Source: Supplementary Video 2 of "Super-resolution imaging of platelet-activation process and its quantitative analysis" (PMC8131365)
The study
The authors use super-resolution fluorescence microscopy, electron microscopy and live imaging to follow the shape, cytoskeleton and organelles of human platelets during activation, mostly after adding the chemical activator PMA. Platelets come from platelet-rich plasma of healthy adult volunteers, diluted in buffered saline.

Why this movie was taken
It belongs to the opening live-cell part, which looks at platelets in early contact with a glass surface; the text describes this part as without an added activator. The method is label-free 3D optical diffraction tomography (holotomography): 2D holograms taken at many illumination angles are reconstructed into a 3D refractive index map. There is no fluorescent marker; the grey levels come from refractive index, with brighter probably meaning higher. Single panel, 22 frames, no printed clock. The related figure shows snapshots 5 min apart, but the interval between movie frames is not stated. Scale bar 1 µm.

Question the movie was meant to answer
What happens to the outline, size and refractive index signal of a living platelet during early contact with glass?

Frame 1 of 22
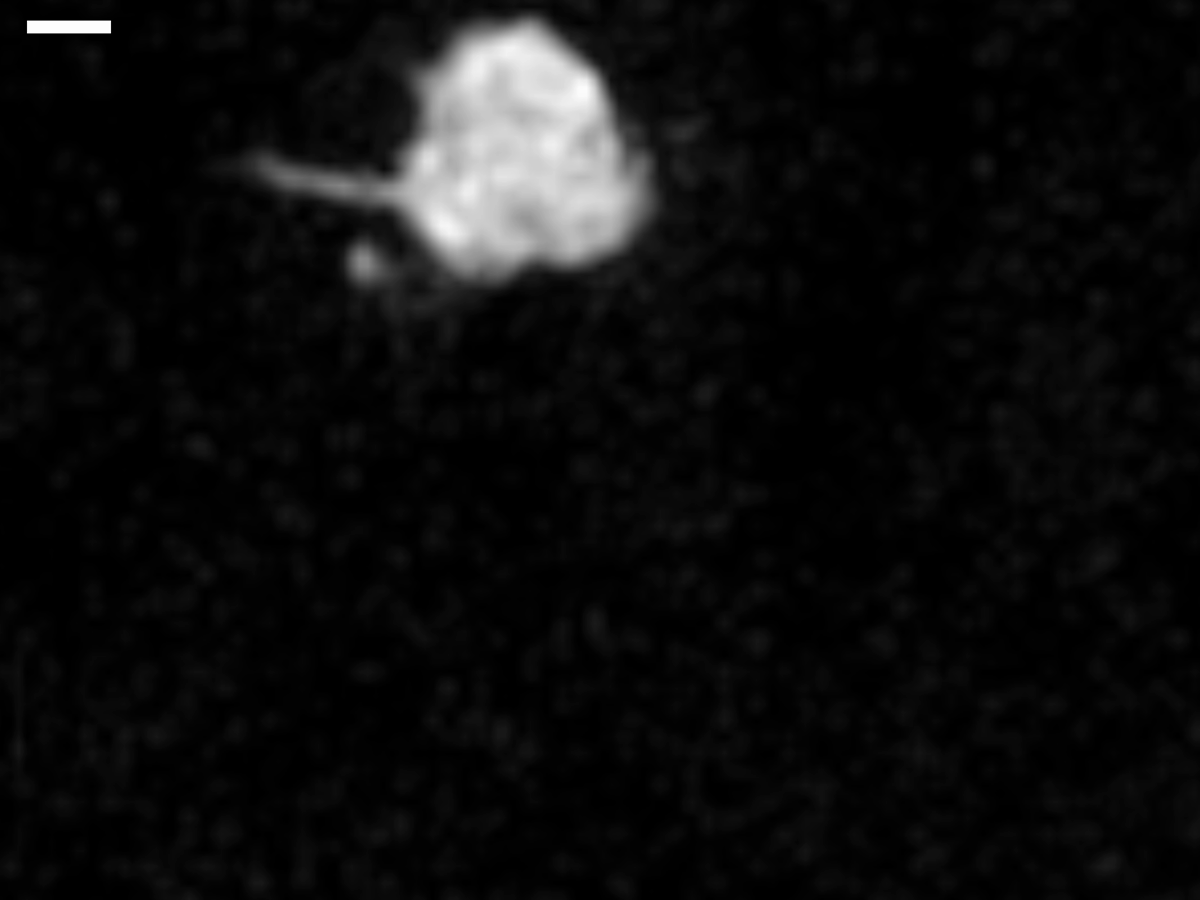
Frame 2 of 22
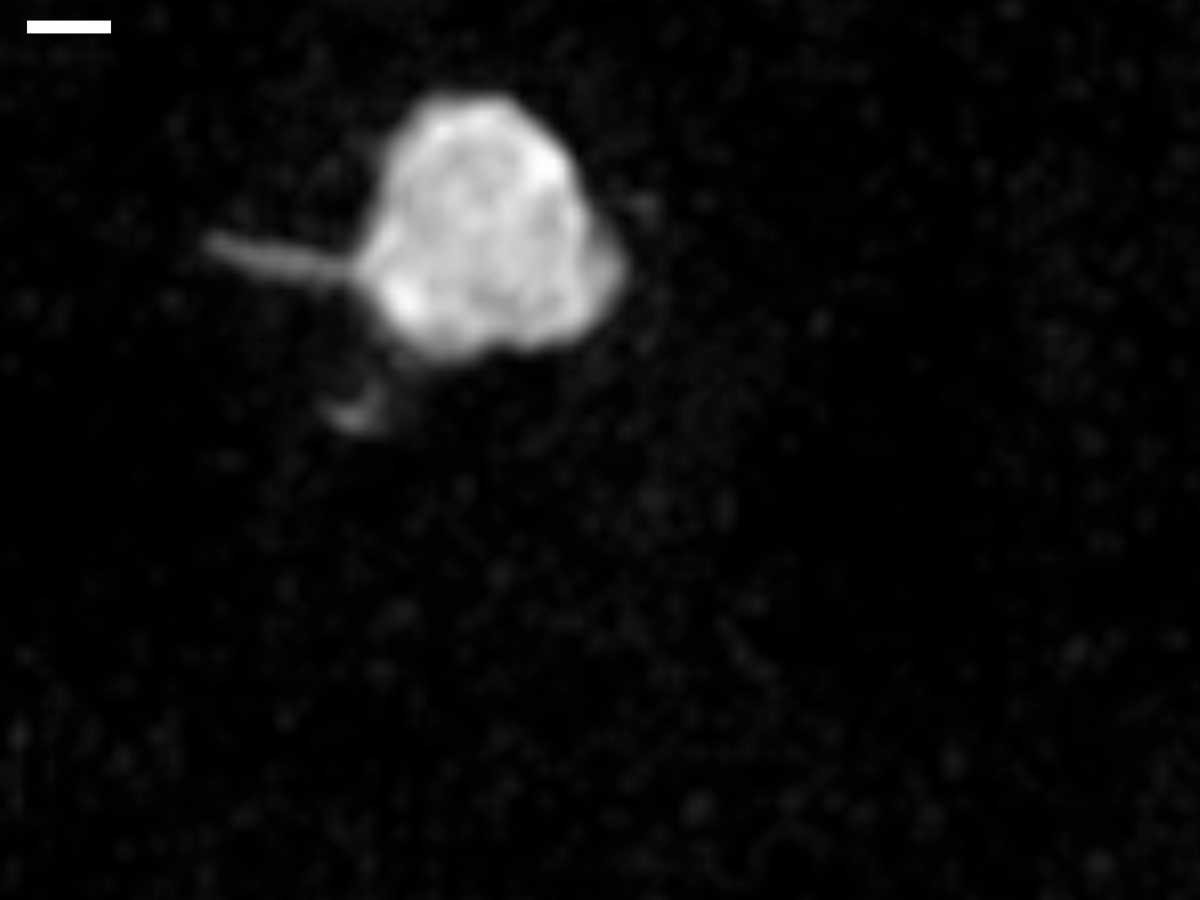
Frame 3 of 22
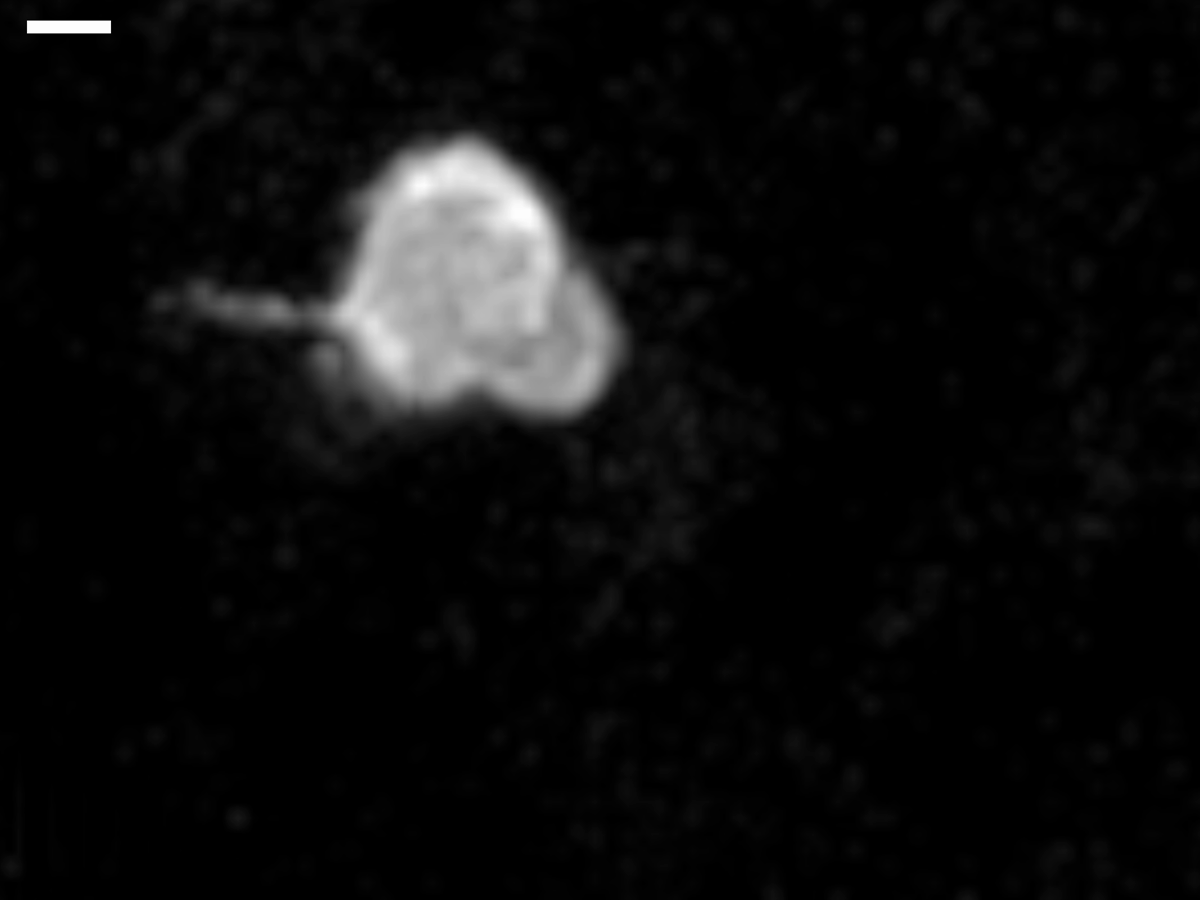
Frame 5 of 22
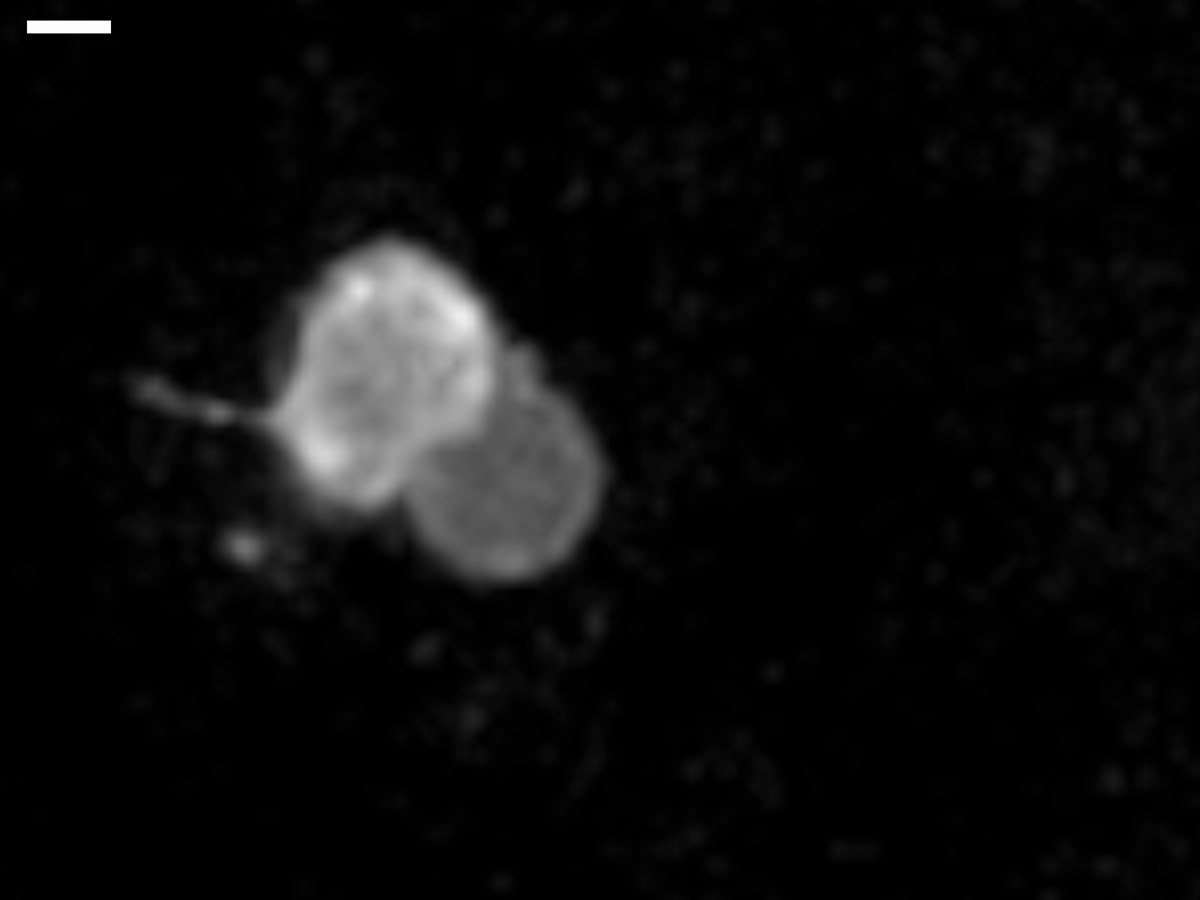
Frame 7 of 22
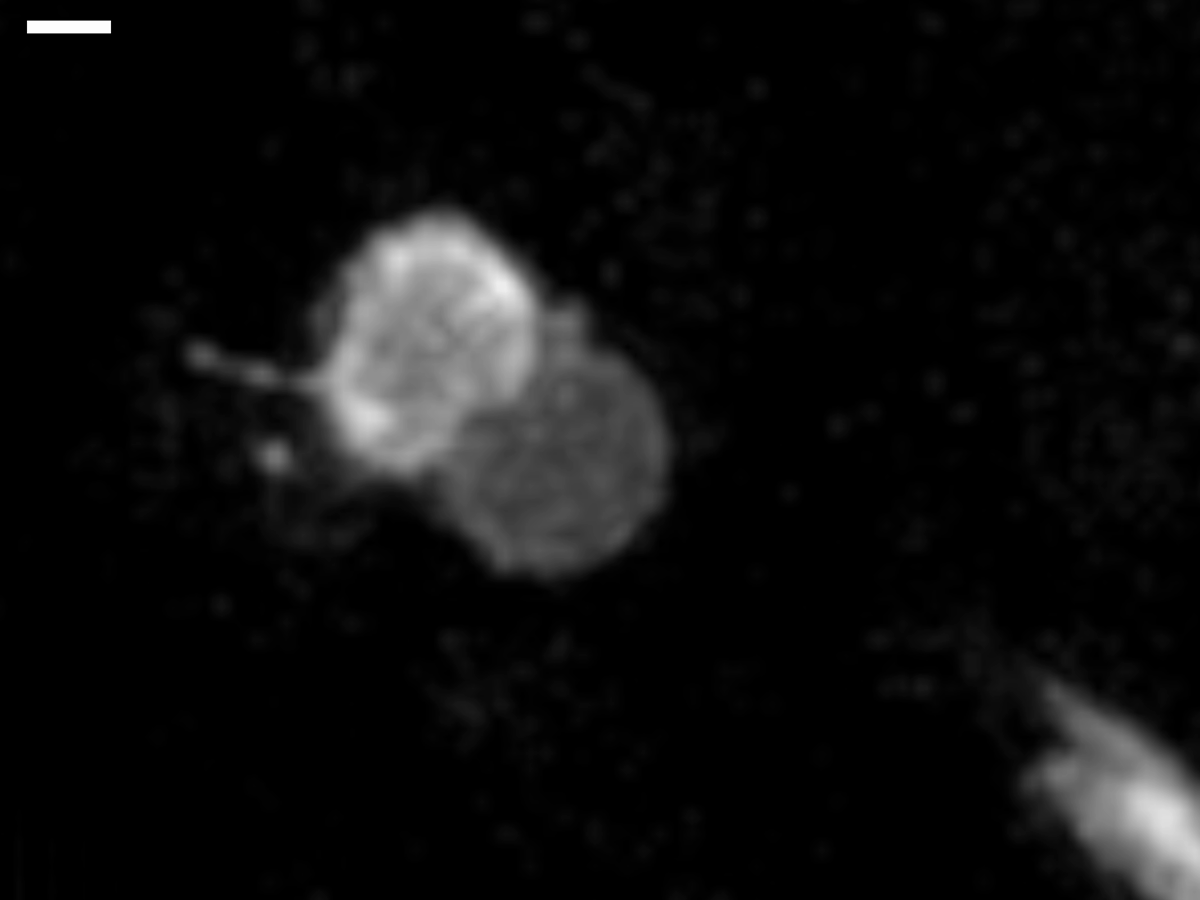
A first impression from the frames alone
Two platelets in what may be one recording take different fates. The notes find that frame-to-frame shifts match a cell in the companion movie, mostly to about 0.1 µm, over frames 3-20. Independent dishes would not be expected to share an irregular shift sequence, so the two movies may be crops of one recording, despite the mismatch at the first step. That would make them an internal control: same glass, medium and time, yet one balloons and the other extends moving filopodia without ballooning. A dilute bath or light exposure could not then be the sole cause. Cell age, calcium load, mitochondrial state or local surface chemistry could set the difference. This rests on the notes; the companion movie is not shown here.

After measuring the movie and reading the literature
One platelet balloons while another grows thin filaments
Two published movies of human platelets touching glass share 17 of 21 frame-to-frame jolts, so they were very probably filmed in one session; one platelet swells a balloon while another only extends thin filaments, a mix of responses already known for platelets.

Two movies of human platelets on bare glass accompany the source paper. In Video 2 a platelet blows out a pale balloon; in Video 1 a compact platelet extends moving filopodia beside a larger lobed cell. The first reader proposed that both are crops of one recording because their frame-to-frame shifts match. The test that would settle this, raw timestamps and stage positions, cannot be run here, and part of the evidence goes against the strict version.

The match is real. The cells jump up to 1.9 µm between frames along one diagonal axis, and 17 of 21 jumps agree between movies within 0.14 µm. Over frames 3-20 r=0.998 with 0.06 µm rms error; over all steps r=0.917 with 0.42 µm error. The jitter is partly periodic, but copying it at its apparent period leaves 0.8 µm error, and 0 of 50,000 surrogates with the same spectrum reached the match. One imaging session is very probable, one dish probable.

One simultaneous field is not established. Four of 21 steps disagree by 0.33-1.31 µm, around frames 1-2 and again at frame 21. The frame-21 mismatch lies on the drift axis, is undone one frame later, and a debris speck beside the platelet moves with it. Different raw frames may have been used there, or two stage positions visited in turn. The ballooning platelet and the lobed cell also separate by 0.64 µm sideways, perhaps because the lobed cell moves. Figure 1a and 1b show no evident common object, and Methods and supplement give no dish, field or interval.

The fates differ, with one cell each. The ballooning platelet's footprint grows from 12.0 to 22.4 µm² (frames 3-21); the filopodial platelet stays at 5.0-5.4 µm² through frame 21. They already differ at frame 1, and the third cell is large and dim throughout.

What follows is narrow. If the bath was shared, dilution or illumination alone did not make this one compact platelet balloon. Either could still trigger a susceptible cell, and time since contact is unknown. Calcium, mitochondria, age and surface were not measured. The paper itself reports protrusions in 'a few' platelets and ballooning 'often', and the nearest known work, a review (PMC7062866), describes division into balloon-shaped and other platelets under one stimulus, with calcium and mitochondrial thresholds proposed elsewhere. What remains new is documentary: these movies probably form an accidental one-against-one control.

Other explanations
1. Independent dishes with a reproducible stage pattern: about 8%. For: quasi-periodic steps (lag-5 autocorrelation 0.71). Against: lag-5 copy errs by about 0.8 µm, versus 0.06 between movies. Not tested against a third recording; none exists.
2. Chance: under 1% (0 of 50,000 surrogates).
3. Two stage positions in one time-lapse with shared drift: about 45%. For: 4 of 21 discordant steps, frame 21 on the drift axis, speck moving with its platelet. Against: return errors would have to agree to 0.06 µm elsewhere.
4. One field, two crops, different raw frames at 1 (perhaps 2) and 21: about 40%. For: the close agreement. Against: no Video 1 frame lies within 0.8 µm of main frame 21, so unshown raw frames are needed; 0.64 µm sideways drift between main and lobed cell, unless that is cell motion.
5. Platelet itself moving at frame 21: unlikely (out and back on the drift axis, with its speck).
6. Fates differ by time since contact or prior damage: not excluded; the ballooning platelet already carries a protrusion at frame 1.

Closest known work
Nearest: PMC7062866 (opened passages, review): one stimulus gives discrete populations, 20-40% of collagen-plus-thrombin platelets becoming PS-exposing, with balloon morphology; why is unclear. Same: divided fate in a shared bath. Differs: agonists and PS markers; here bare glass and refractive index. It also states that platelets balloon on collagen/CRP but not fibrinogen.
PMC8131365 (opened, source): reports both behaviours; does not compare them within one session.
PMC8608364 (opened passages, review): all-or-nothing commitment by cytosolic and mitochondrial calcium; not measured here.
PMC5459805 (opened passages): live ballooning in PRP on collagen; synchronous within but not between aggregates. Differs: coated surface, aggregates.
PMC7472438 (opened passages): filopodia and ballooning in separate assays.
PMC6012506 (opened passages): ballooning and procoagulant spreading depend differently on AQP1.
PMC7526686 (opened, no match for balloon or filopodia): tomography of mouse platelets.
Left as new: only that these two movies probably share a session.

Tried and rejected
Per-frame background noise as a shared-field fingerprint: raw r=0.51, detrended 0.28, contaminated by passing cells. Cell grey levels as a fingerprint: r=0.15 even between two cells of one crop. Matching main frames 1 and 21 to neighbouring Video 1 frames: none closer than 0.8 µm. Background texture to tell field motion from cell motion: static versus shifted correlation indecisive (medians 0.36 vs 0.27 main, 0.32 vs 0.28 Video 1). Debris speck: usable at frames 19-22, switches object earlier. Comparing without scale bars: slightly worse (0.077 vs 0.062 µm). My first report's dense-body fall (7.9 to 3.8 µm²) included young balloon and is corrected.

